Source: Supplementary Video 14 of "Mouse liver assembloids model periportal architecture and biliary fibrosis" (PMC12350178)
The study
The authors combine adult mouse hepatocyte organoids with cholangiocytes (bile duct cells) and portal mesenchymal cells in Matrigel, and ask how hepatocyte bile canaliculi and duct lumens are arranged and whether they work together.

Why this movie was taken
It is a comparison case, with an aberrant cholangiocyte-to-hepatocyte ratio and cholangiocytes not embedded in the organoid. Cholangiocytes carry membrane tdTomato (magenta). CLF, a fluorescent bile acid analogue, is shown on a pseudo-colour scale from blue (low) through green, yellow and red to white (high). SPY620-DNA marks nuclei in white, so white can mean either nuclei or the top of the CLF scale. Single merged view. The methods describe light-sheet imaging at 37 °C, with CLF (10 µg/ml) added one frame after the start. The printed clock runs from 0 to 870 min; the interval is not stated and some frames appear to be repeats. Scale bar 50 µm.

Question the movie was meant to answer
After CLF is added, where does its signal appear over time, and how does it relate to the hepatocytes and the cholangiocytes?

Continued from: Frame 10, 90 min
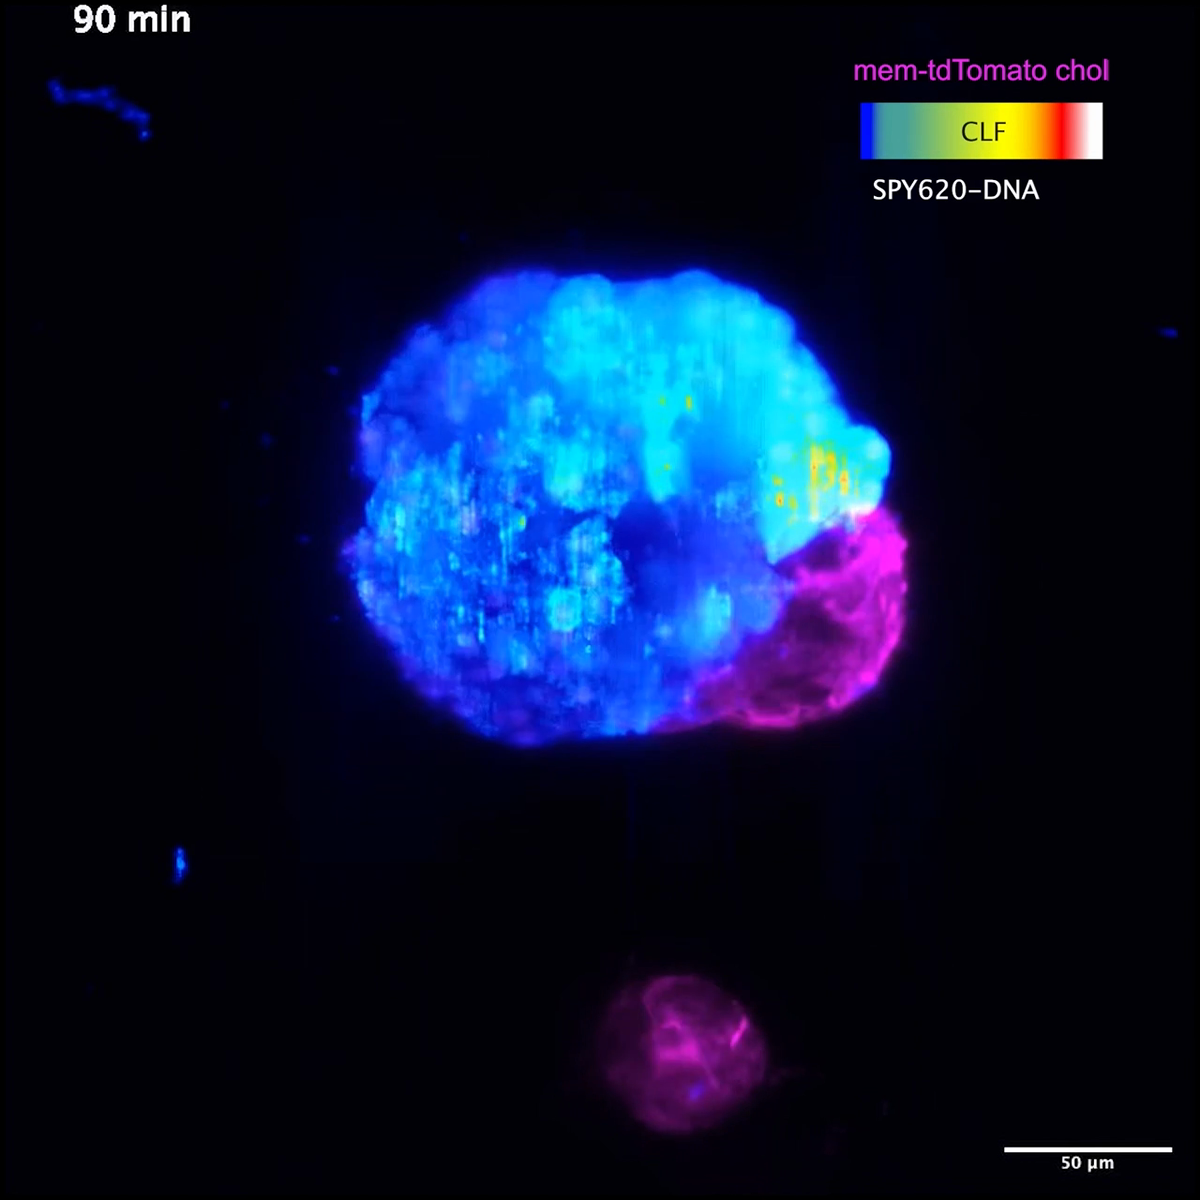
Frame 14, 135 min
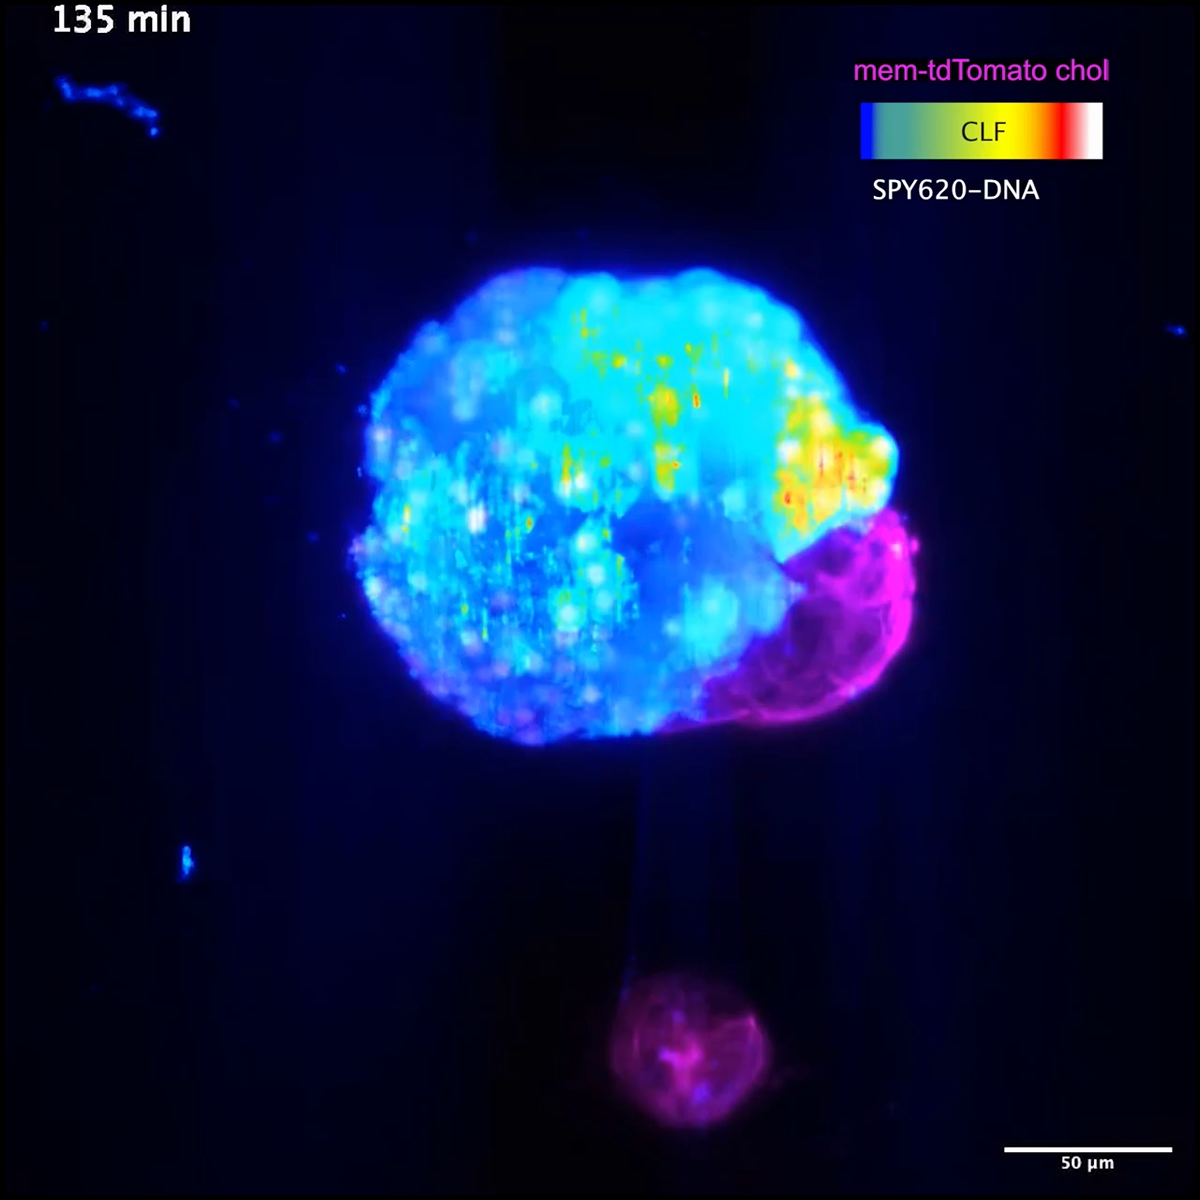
Hepatocytes are still gaining CLF faster than they lose it, with slow growth to 120 min and then a jump by 135 min. In the lobe touching the cholangiocyte cap, the clustered foci have spread into a mid-to-upper-scale patch across most of the lobe. That breadth suggests cytoplasm is filling along with any canalicular pockets or vesicles. Neighbouring hepatocytes have strengthened their existing foci and gained new ones, and a few now appear in the dim half, so local concentration is no longer confined to the best-loaded cells. The haze around the organoid and the debris also brightened at the jump, so part of it is probably optical or from the medium.

Round whitish spots about 7 µm wide, scattered over the hepatocytes, are best read as nuclei taking up SPY620-DNA rather than peak CLF.

Cholangiocytes in the cap now show cleaner, curved membrane outlines around spaces still without clear CLF, and its border with the loaded lobe remains sharp. The separate group carries only a few faint specks, so ductal transfer remains unsupported.

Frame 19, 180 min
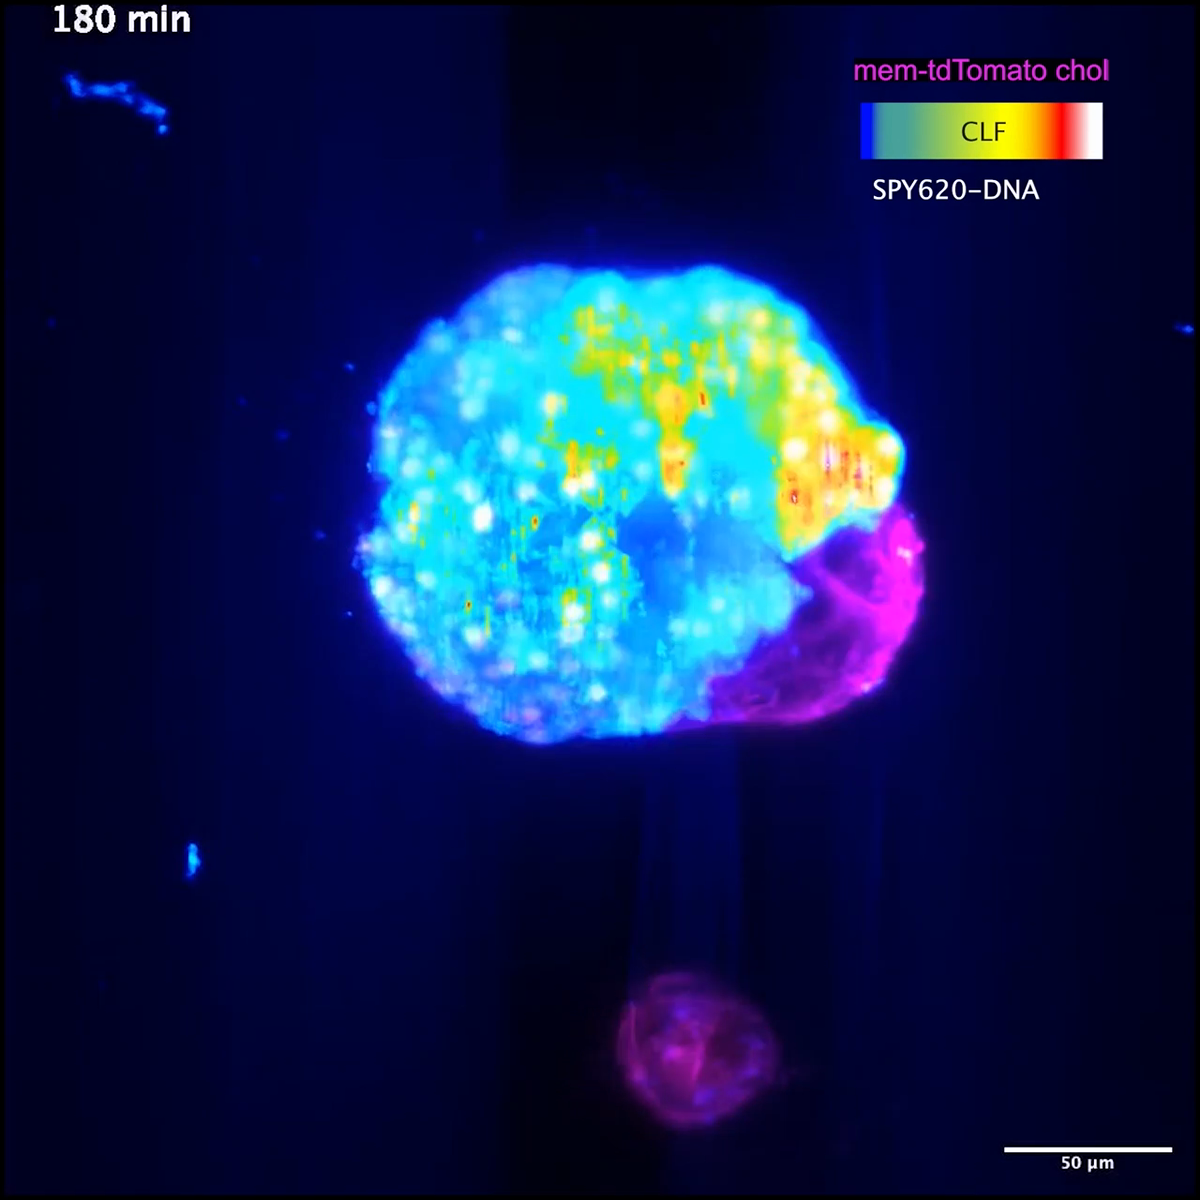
Hepatocytes keep accumulating CLF without levelling off, and high loading is no longer confined to the lobe touching the cholangiocyte cap. After little change to 165 min, the mid-to-upper-scale zone extends along the organoid's outer margin by 180 min, and separate foci in the neighbouring lobe merge into patches. This probably reflects filling cytoplasm between existing canalicular pockets or vesicles, since no branching channels appear. The hepatocytes by the cap's inner tip remain dimmest, so proximity to cholangiocytes does not predict loading.

The medium brightens with this jump, as it did by 135 min; in the smaller step by 90 min, only debris brightened clearly. Such sharing suggests that imaging or processing exaggerates the steps, so I would trust the overall rise more than apparent bursts of transport.

SPY620-DNA marks more hepatocyte nuclei. Cholangiocytes continue rearranging their membranes, with straighter folds now crossing the cap, but its dark spaces gain no clear CLF. The separate group shows only faint specks, so hepatocytes still have no demonstrated ductal outlet.

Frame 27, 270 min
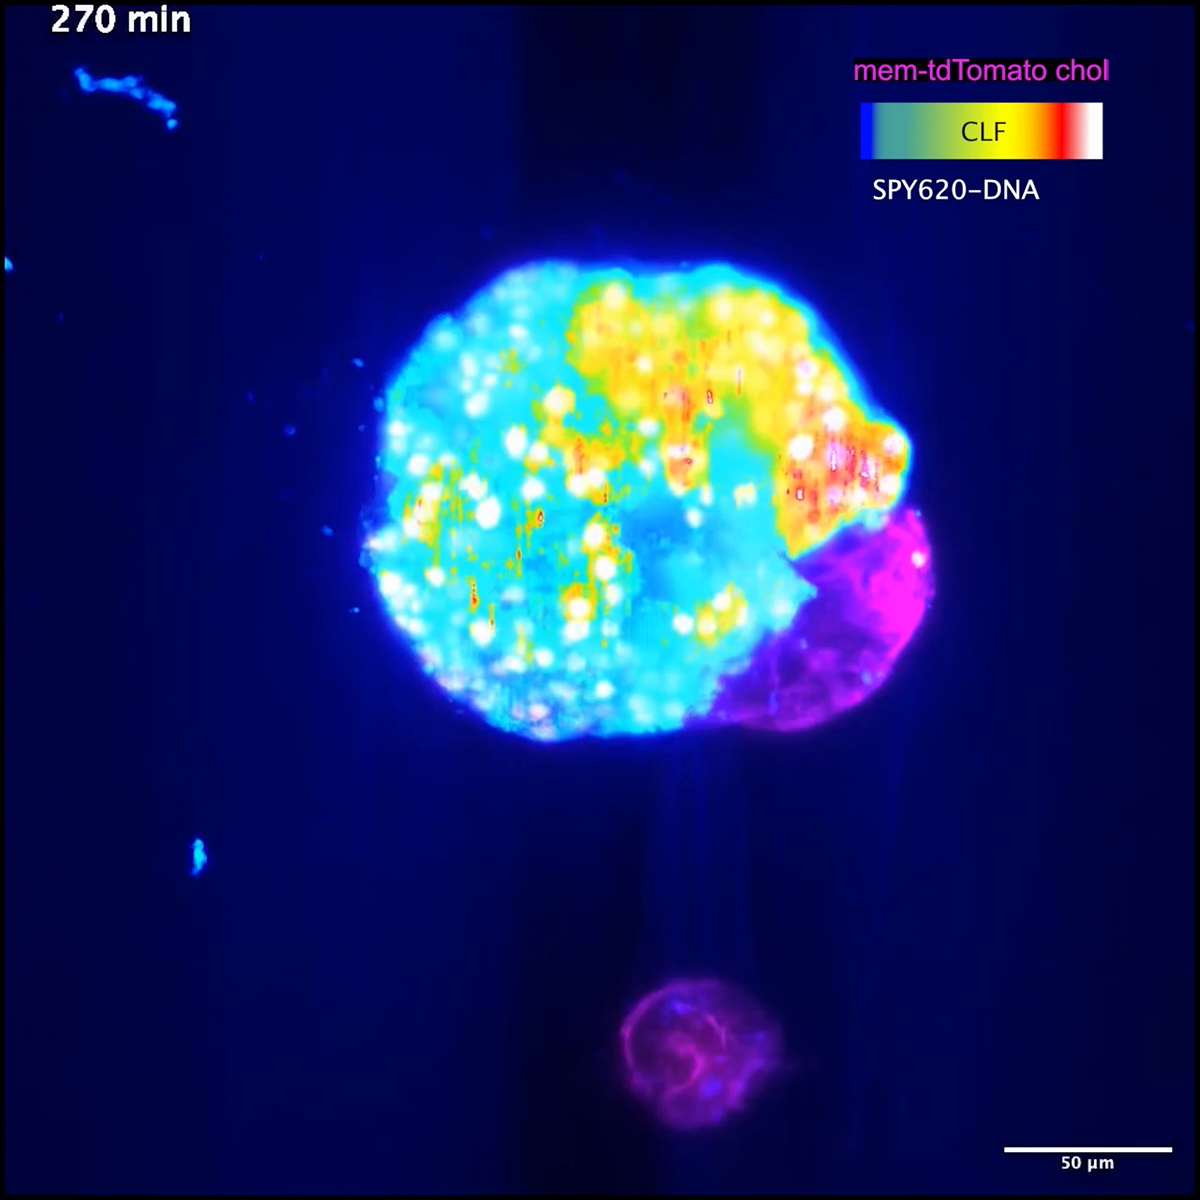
Hepatocytes are still loading CLF after four and a half hours, and cytoplasmic filling remains the main mode. Along the outer margin, the separate patches have merged into an almost continuous mid-to-upper-scale zone, while the lobe touching the cholangiocyte cap now has foci near the top of the scale. Such retention would be expected if exported CLF stays in closed canalicular pockets or vesicles. The sharp edge between this zone and its dimmer neighbours persists, supporting lasting differences in transport or retention. A new cell-sized patch appears among nuclei near the cap's inner border by 195 min, shrinks at 225–240 min and is largest, about 11 µm across, by 270 min, so local filling there rises and falls. Hepatocytes along the outer margin gain fastest to 210 min, slow to 255 min and step up again at 270 min. The medium shares this last step but shows none comparable at 225 min, so the steps are still partly optical but do not keep a fixed rhythm.

The cap's interior has gained a faint, even CLF haze, but the medium brightened too and the separate cholangiocyte group gained much less. Scattered hepatocyte light is therefore likelier than ductal filling, though weak cholangiocyte uptake is possible. Brighter SPY620-DNA nuclei make the highest CLF levels harder to read. The separate group's membranes now form a curved outline, without a CLF-filled lumen.

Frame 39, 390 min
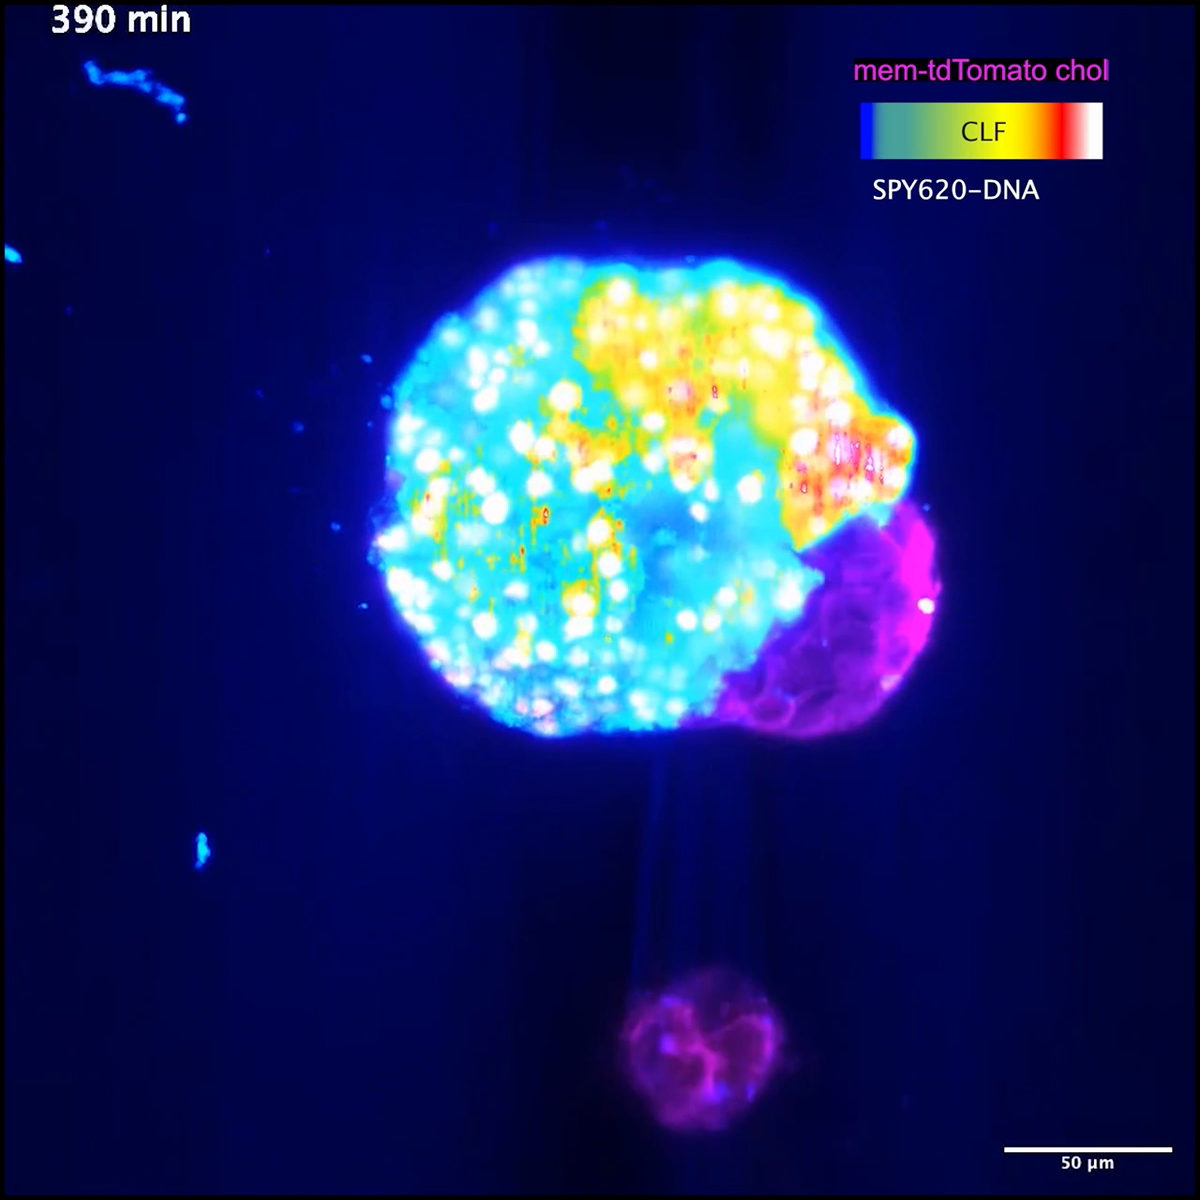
Hepatocytes have stopped gaining CLF visibly: the high zone along the outer margin stays at the level it had reached by 270 min, so uptake now roughly balances export, leakage and bleaching, or the analogue is running short. The medium's signal peaks near 300 min, then slips by about 10%, without further shared jumps. In the dimmer half, several foci weaken, and the cell-sized patch by the cap's inner border shrinks unevenly to a trace by 390 min. Nuclei around it stay bright, which favours local release over a simple focus shift. The growing round spots mostly report SPY620-DNA in nuclei.

Cholangiocytes stay active, and the cap's free edge beyond the tapered end bulges about 7 µm farther out while the hepatocyte outline holds still. A compact spot on the cap's rim, present since about 135 min and perhaps a condensed nucleus or adherent debris, travels about 15 µm along it, while a second spot drifts toward it. Such opposed paths fit cells moving separately better than the cap turning as one body. Membranes in the separate group reorganise from a curve into a branched, Y-shaped partition, and clearer rounded outlines appear in the cap. The enclosed spaces gain no CLF, so the fading patch cannot be read as drainage into a duct.

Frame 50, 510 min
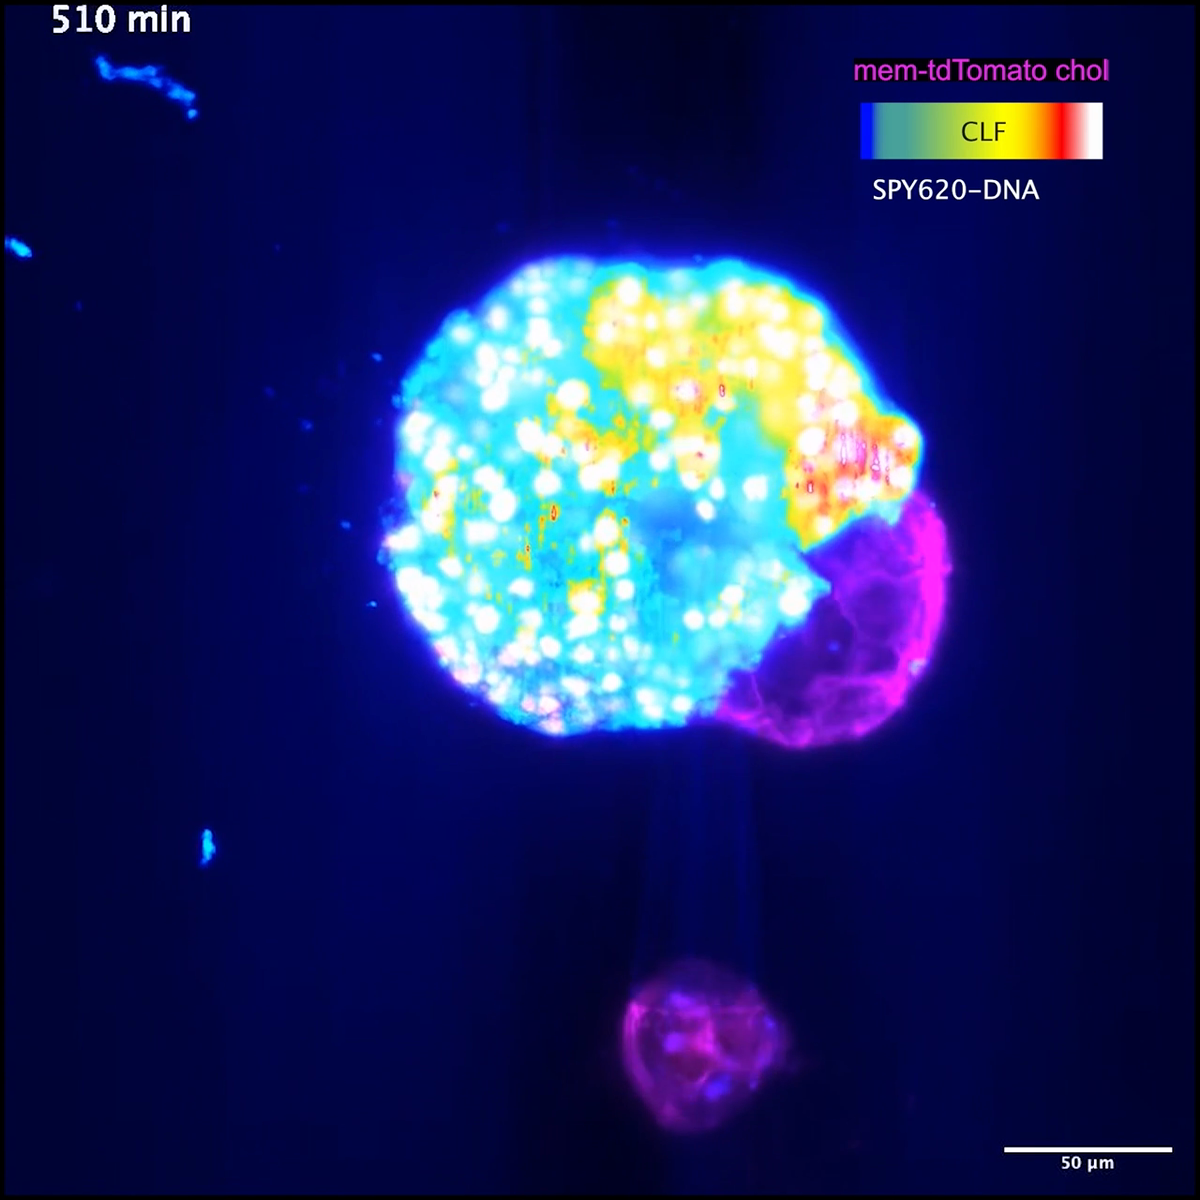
The hepatocytes hold their CLF near a plateau: the high zone along the outer margin and the hot lobe beside the cap barely change over two hours. A dip at 405 min is shared by the medium and mostly recovers by 435 min, so it is probably optical rather than a burst of export. Uptake and loss therefore remain balanced, or CLF stays trapped. The cell-sized patch near the cap's inner border is an exception: it rebrightens by 435–450 min, then fades again. Repeated local filling and release is possible, as is movement through focus. SPY620-DNA keeps brightening hepatocyte nuclei.

Cholangiocytes remodel more visibly. In the cap, thin shifting membranes give way to a broader dark space behind a bright outer wall, perhaps an opening lumen or flattened cells, and the free edge bulges a further 3–4 µm. That space gains only faint CLF specks, so even a lumen would show no bile filling from hepatocytes. The compact rim spot is gone by 405 min, without showing whether a cell died or moved, while the second spot advances about 8 µm along the rim by 435 min and stops. The separate group replaces its Y-shaped partition repeatedly. A few low-level CLF patches up to about 7 µm wide stay in it, possibly weak uptake or adherent dye.

